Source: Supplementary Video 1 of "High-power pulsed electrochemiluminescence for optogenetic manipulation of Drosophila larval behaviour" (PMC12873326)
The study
The authors build semi-transparent electrochemiluminescent devices (ECLDs) and test them as light sources for optogenetics in Drosophila larvae. All animals carry 412-GAL4 driving the light-gated channel CsChrimson, tagged with mVenus, in 'Down and Back' (DnB) interneurons. Larvae are placed in water droplets about 3 mm across on the device to keep them at one position, and are filmed from underneath.

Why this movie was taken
It is a reference recording without light stimulation. It shows one second instar larva confined in a water droplet. The image is greyscale, with no fluorescent marker reported: the larva is lit from above by infrared light (peak 853 nm), outside the excitation range of CsChrimson, and viewed with an inverted microscope (2x objective). Single panel. The methods give 20 frames per second; the file seems to contain repeated frames, so true timing is uncertain. No clock or scale bar is visible. Whether this animal's food contained the cofactor all-trans-retinal is not stated.

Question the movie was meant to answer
How does a larva confined in a water droplet behave when no stimulating light is given?

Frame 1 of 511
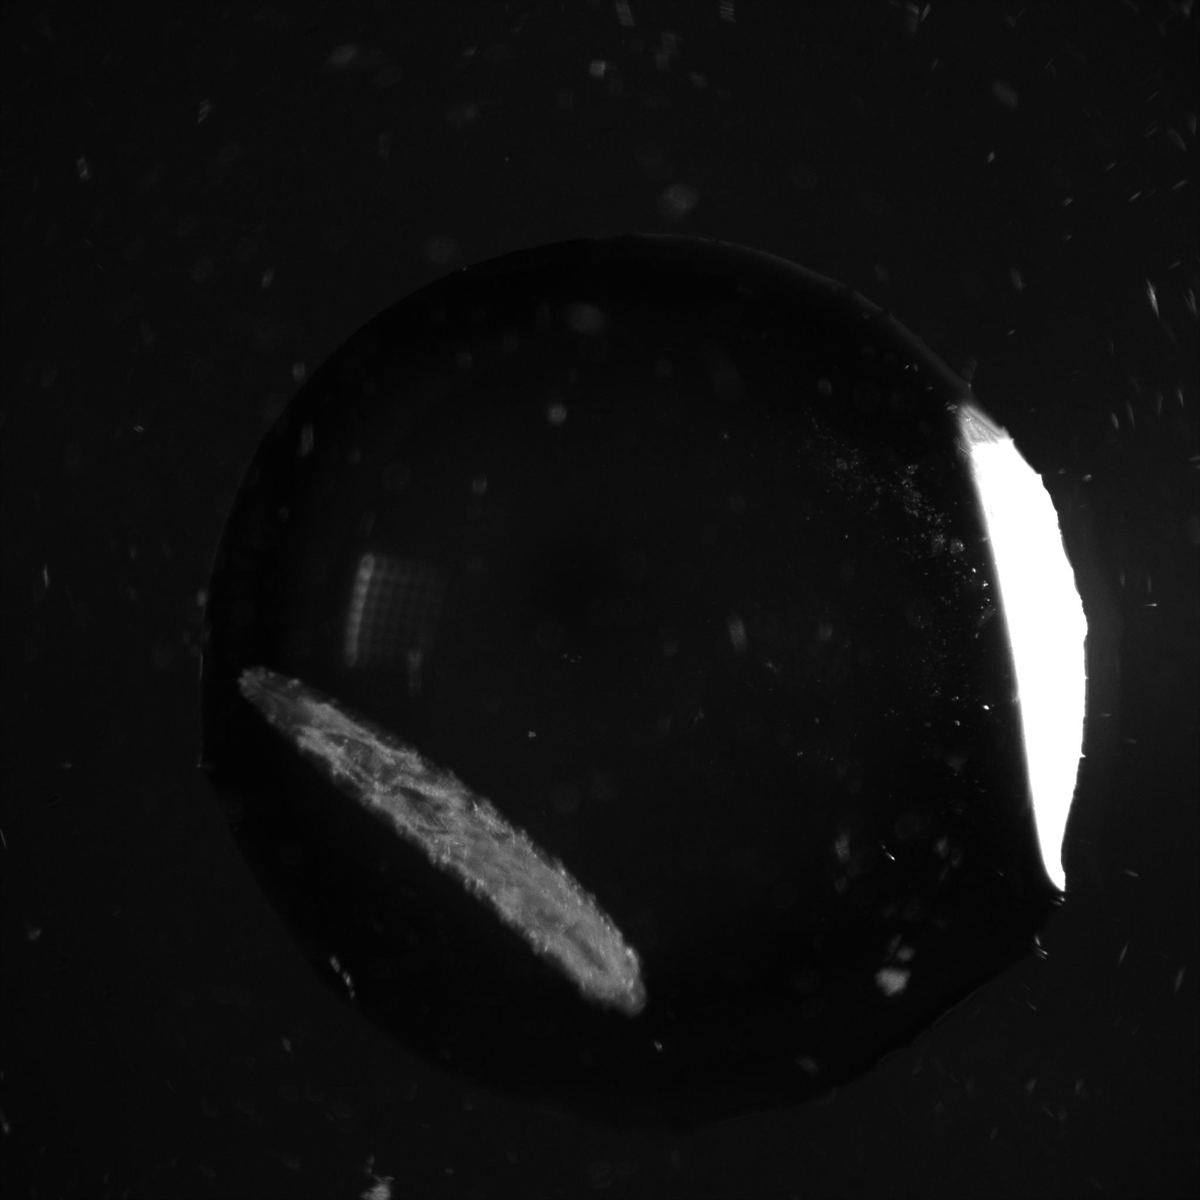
The animal is a second instar larva whose segmented body wall muscles act against a fluid-filled body. In crawling larvae generally, ventral nerve cord circuits drive contraction waves from segment to segment, usually tail to head for forward movement, while asymmetric contraction bends or sweeps the head. Its DnB interneurons carry CsChrimson. From other work, these cells receive nociceptive and touch input and promote the C-shaped bending that accompanies escape rolling. Light would open the channel and depolarise them, provided retinal is available, but here the infrared illumination should leave it closed. The recording therefore asks what the larva does by itself when surface tension holds it in a droplet, and so how much bending occurs without optogenetic drive.

At this moment the larva is nearly straight and extended, spanning a little over half the droplet, with no C-bend or curl. The narrower, more translucent end, probably the head, lies near the water's edge, and the blunter end, probably the tail, points into the droplet. Scattered light from cuticle and internal tissue, likely including fat body, gut and tracheae, makes the body visible. A single frame cannot show whether the larva is resting, paused between movements or mid-stride.

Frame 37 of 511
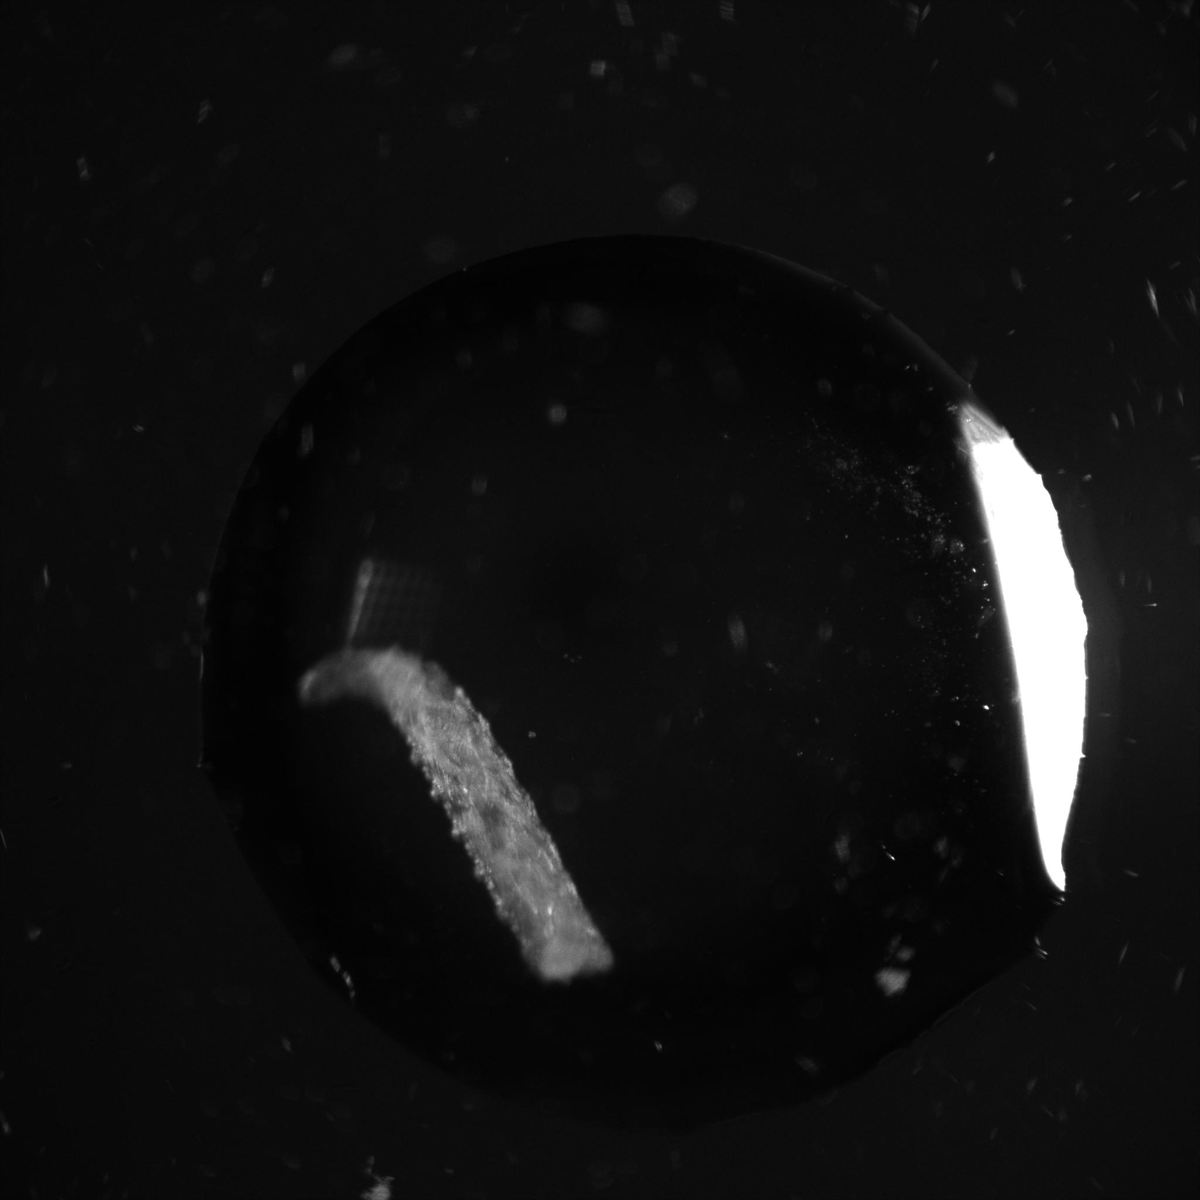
The larva goes from near stillness to active bending, probably through stronger muscle contraction on one face of successive segments. After a quiet start with only slight movement at the narrow end, the blunt, presumed tail end curves first. The bend then shifts through mid-body and ends near the presumed head, while the rear straightens again. The concave side stays the same throughout, so this resembles a one-sided wave moving tail to head, the direction of forward crawling, rather than a held C-bend. The body also shortens by roughly a tenth, although tilt out of the focal plane may add to this.

With little grip in water, the wave reorients the larva and draws its head end away from the droplet's edge. The animal also turns partly about its long axis: the small tail projection, probably the posterior spiracles, shifts from the tip of the taper to the outer, convex edge, leaving a squared-off end. Spiracles sit dorsally in fly larvae, so the bend is probably toward the belly by the end rather than purely sideways. Such bending needs no optogenetic drive, though natural DnB activity could still contribute.

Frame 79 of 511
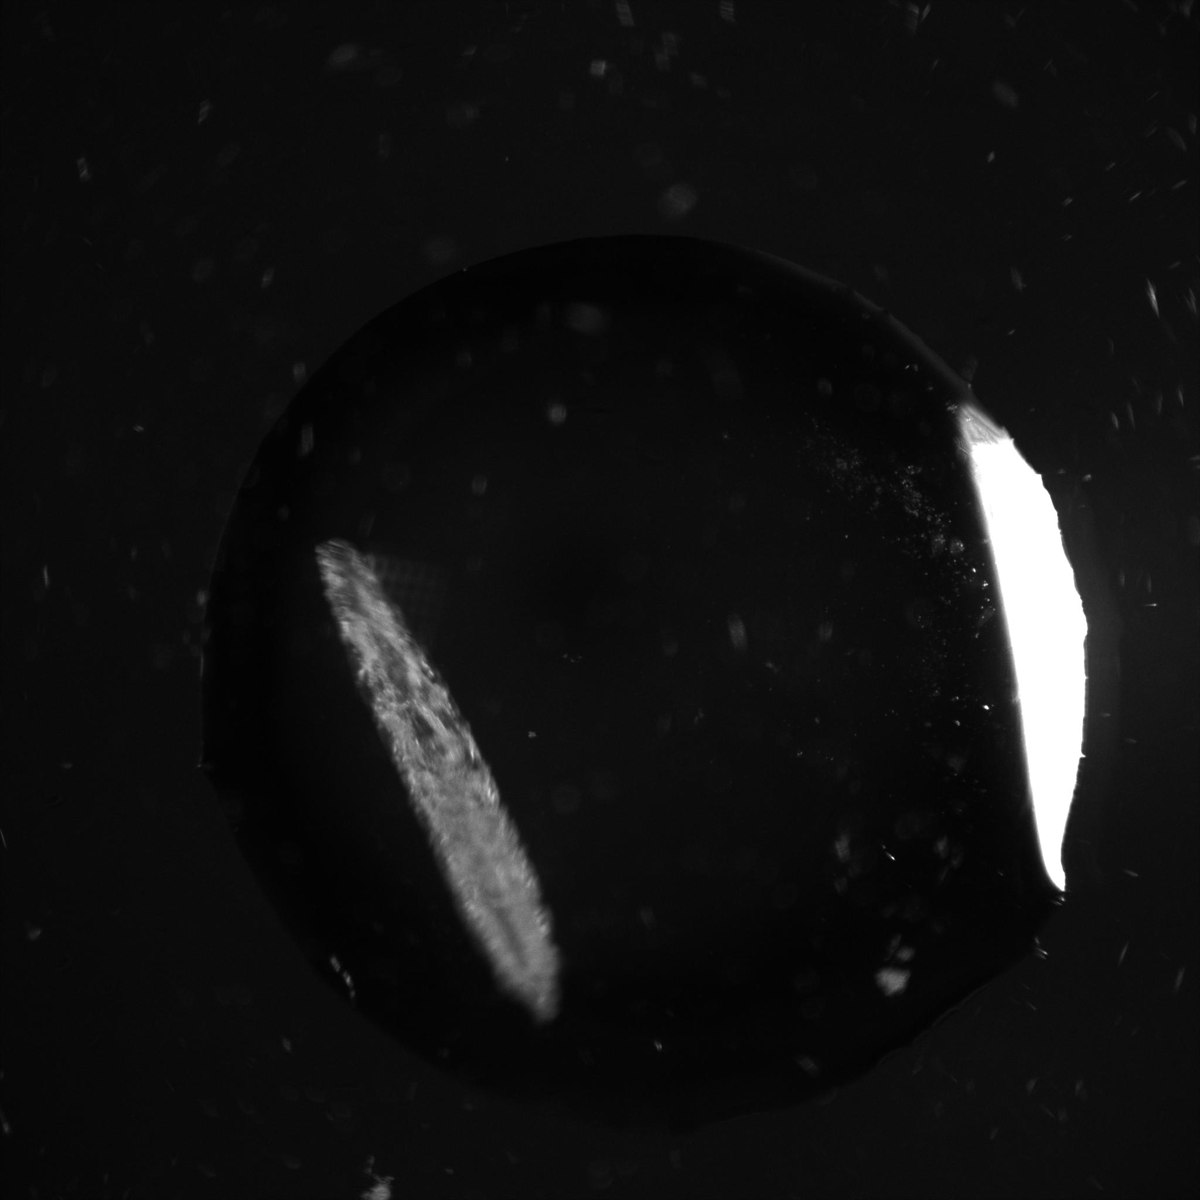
The larva releases its bend in steps and lengthens again by about a tenth, so the bend was a transient posture rather than a sustained C-bend. The presumed head does not simply stay hooked: it eases outward and hooks again twice, most clearly around frames 57 to 60, sliding out as a translucent cone as it does so, and then swings into line with the trunk. These small repeats look like head casts, with front muscles on the concave face contracting and relaxing while the rear barely moves. The body does not overshoot into a bend on the opposite side. Internal fluid pressure and the elastic cuticle probably restore the length, although contraction of the opposite muscles could help.

As it straightens, the larva rolls by perhaps a quarter turn about its long axis. The tail projection moves from the convex edge to the middle of the tail, so the squared-off end becomes tapered, and a dark stripe appears along the middle of the rear. The spiracles have therefore turned from profile toward face view, whether by active twisting or because the straightening body is free to turn in water. The larva's final blur suggests that it is still moving, rather than settled at rest.

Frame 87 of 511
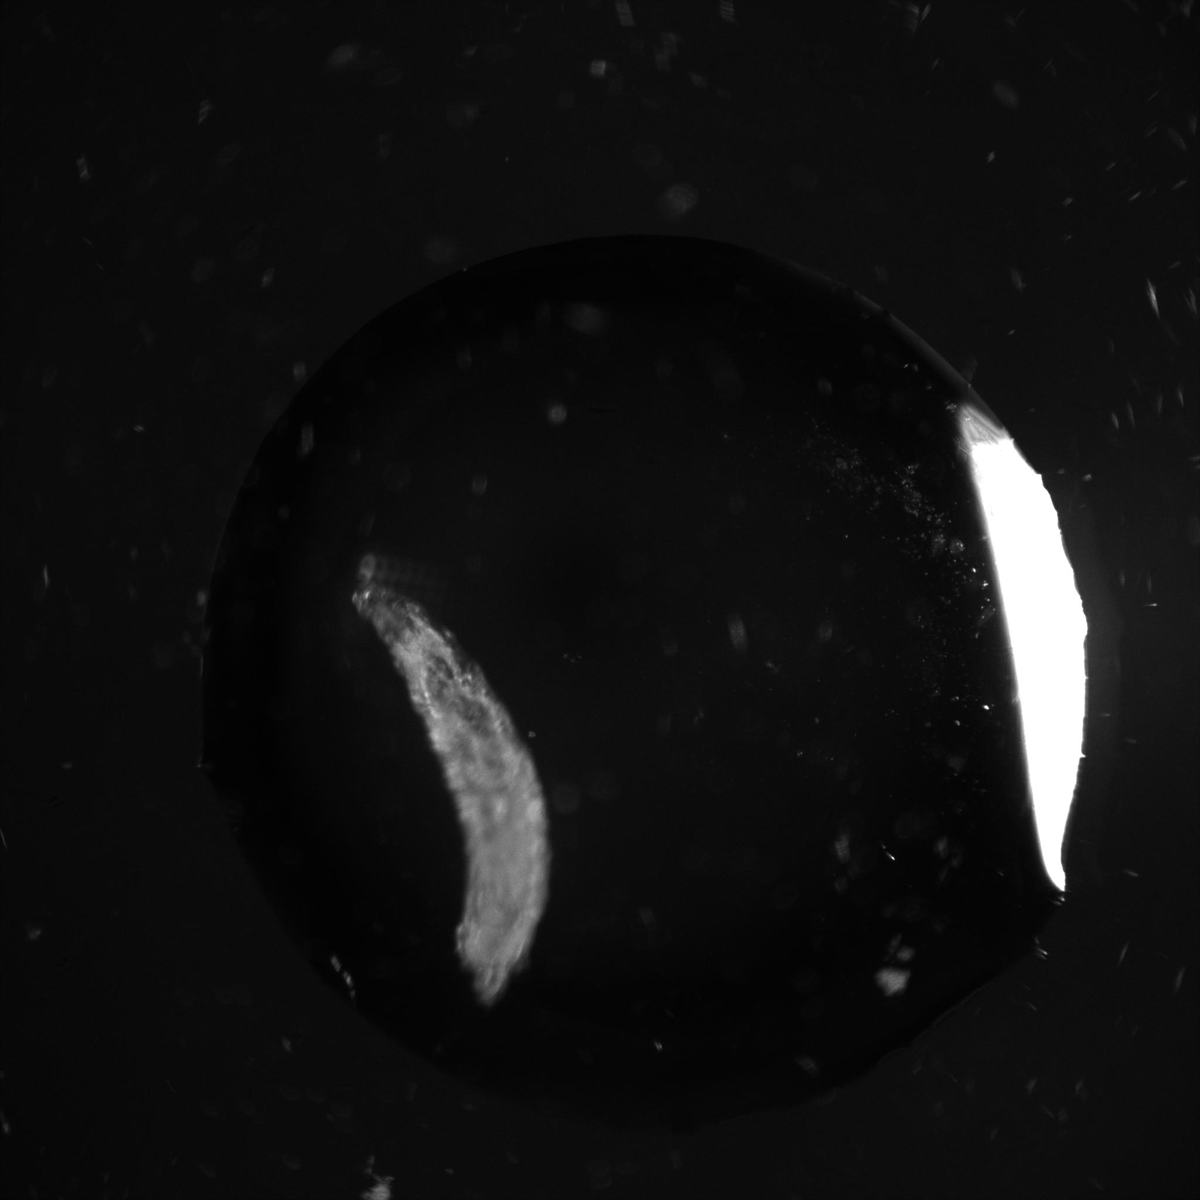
The larva starts a second bend almost as soon as it has straightened, so its unstimulated activity comes in repeated bouts. The tail swings toward the droplet's nearer edge first. Curvature then spreads into the trunk and deepens into a shallow C, strongest in the rear half, while the opposite end is drawn inward. Contraction probably strengthens on the concave side of the rear segments and recruits neighbours further along, and the internal fluid transmits the force. The body also shortens a little, beyond what bending alone would explain, though tilt could contribute.

The tail now identifies itself: a slim cone slides out beyond the broader last segment and carries two parallel tubes, as expected for the paired tracheal stems that open at the posterior spiracles. The slim opposite end, which kinks against the trunk, is therefore the head, and the two early bends have both run from tail to head, the direction of forward crawling. The spiracles sit in mid-tail, so the animal shows a dorsal or ventral face and this bend is probably sideways. No complete roll is visible. This C-like posture appears without stimulating light, so bending alone is not evidence of CsChrimson activation.

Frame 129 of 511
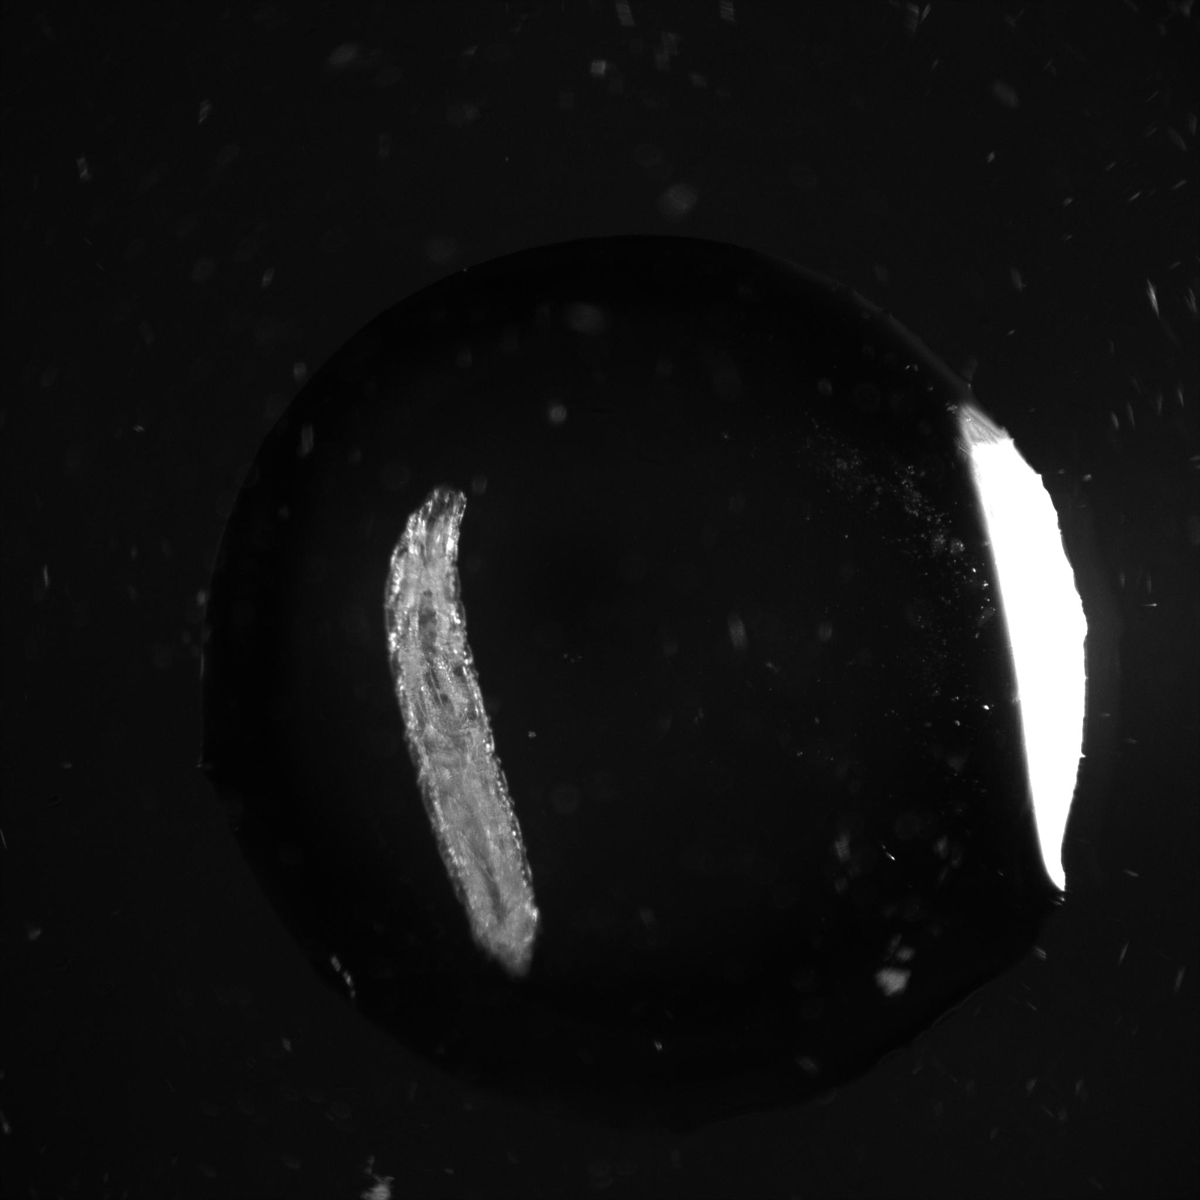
The larva completes a second travelling bend, then turns only its more mobile end the other way. The rear straightens while curvature moves into the front half, and the head hooks sharply before swinging back into line. The bend again runs from tail to head, which strengthens the case for a segmental wave of one-sided muscle contraction over a single fixed C-bend. The body is shortest while the front is hooked, then lengthens, as expected if muscles relax and internal fluid re-extends the segments, although tilt could contribute.

After a brief straight phase, the head curves to the opposite side, while most of the trunk stays nearly straight. Contraction has probably shifted to the opposite side of the front segments, resembling a head sweep. The spiracles stay near the middle of the tail through both movements, so the body has not turned over between them: without stimulating light, the larva can bend to either flank. Paired longitudinal structures near the mobile tip could be tracheal trunks. No complete roll is visible.

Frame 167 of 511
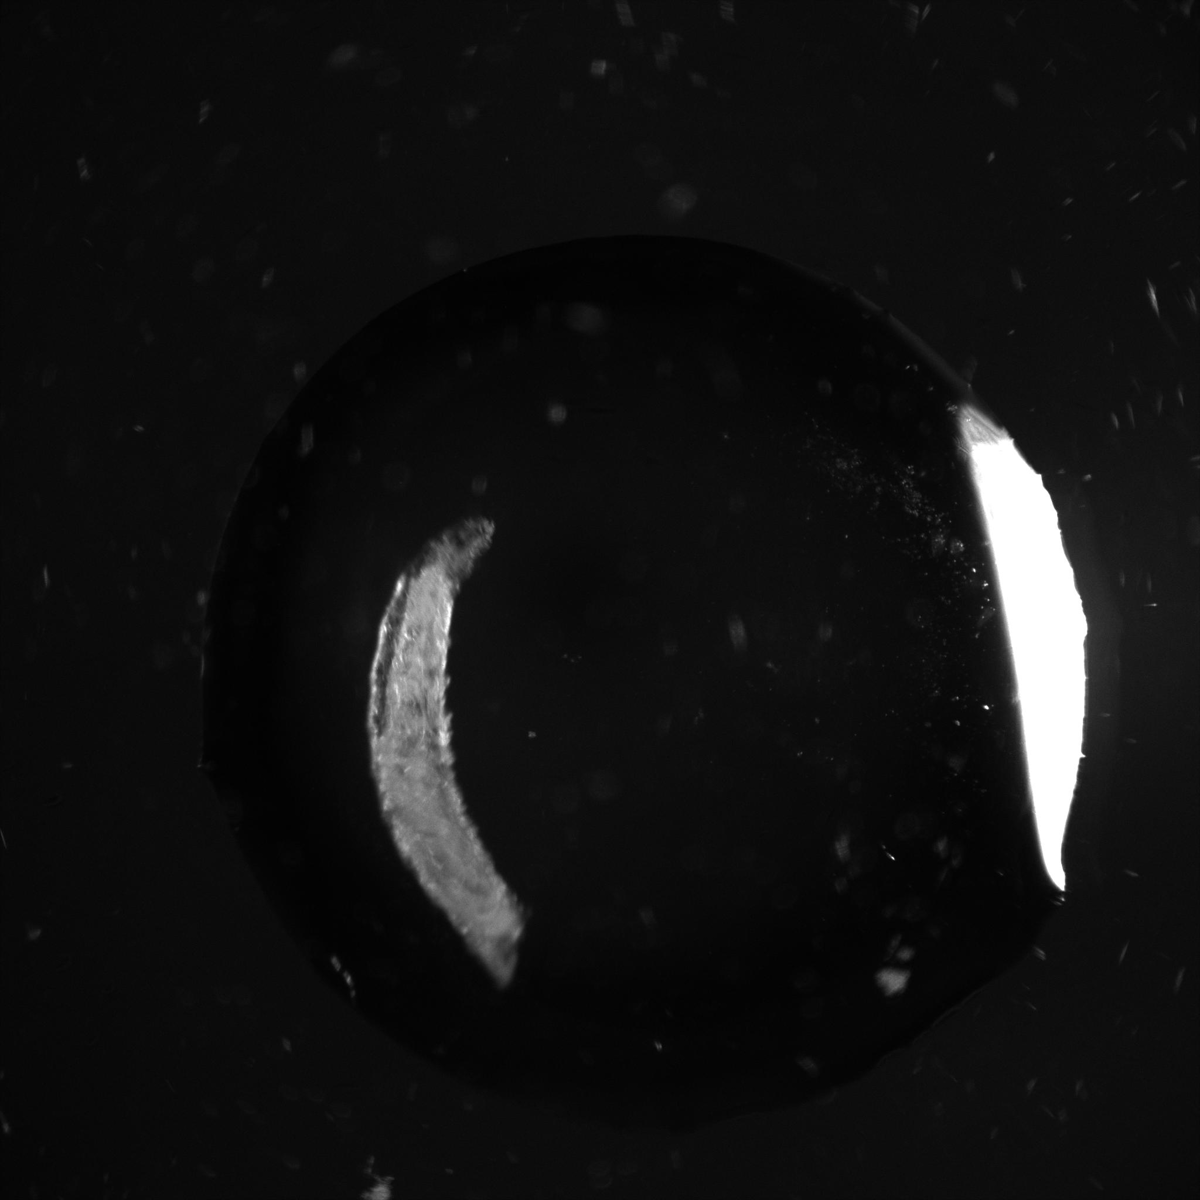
The larva makes repeated small head casts, then turns the last one into a whole-body C-bend. Its head flexes to the same side about three times, straightening and extending slightly after each of the first two, while the trunk and rear stay almost still. This probably reflects rhythmic one-sided contraction in the front segments, with relaxation and fluid pressure restoring length.

On the third flexion, curvature spreads into the trunk and then the rear, and mid-body bows outward. This bend starts at the head, opposite to the earlier ones, so body bending does not always begin at the same end. Length along the body changes little, which favours contraction on one side with stretch on the other over general shortening.

The larva also rolls by up to a quarter turn as the C-bend forms. The spiracles shift from mid-tail toward the convex edge, and the paired longitudinal structures give way to a dark strip along the same edge. Together with the earlier turn, they have crossed from one edge of the body to the other, nearly half a revolution. With the dorsal spiracles on the outside, the C-bend is probably turning into flexion toward the belly. No complete roll is visible. Without stimulating light, a pronounced C-bend can therefore grow out of apparent head casting.

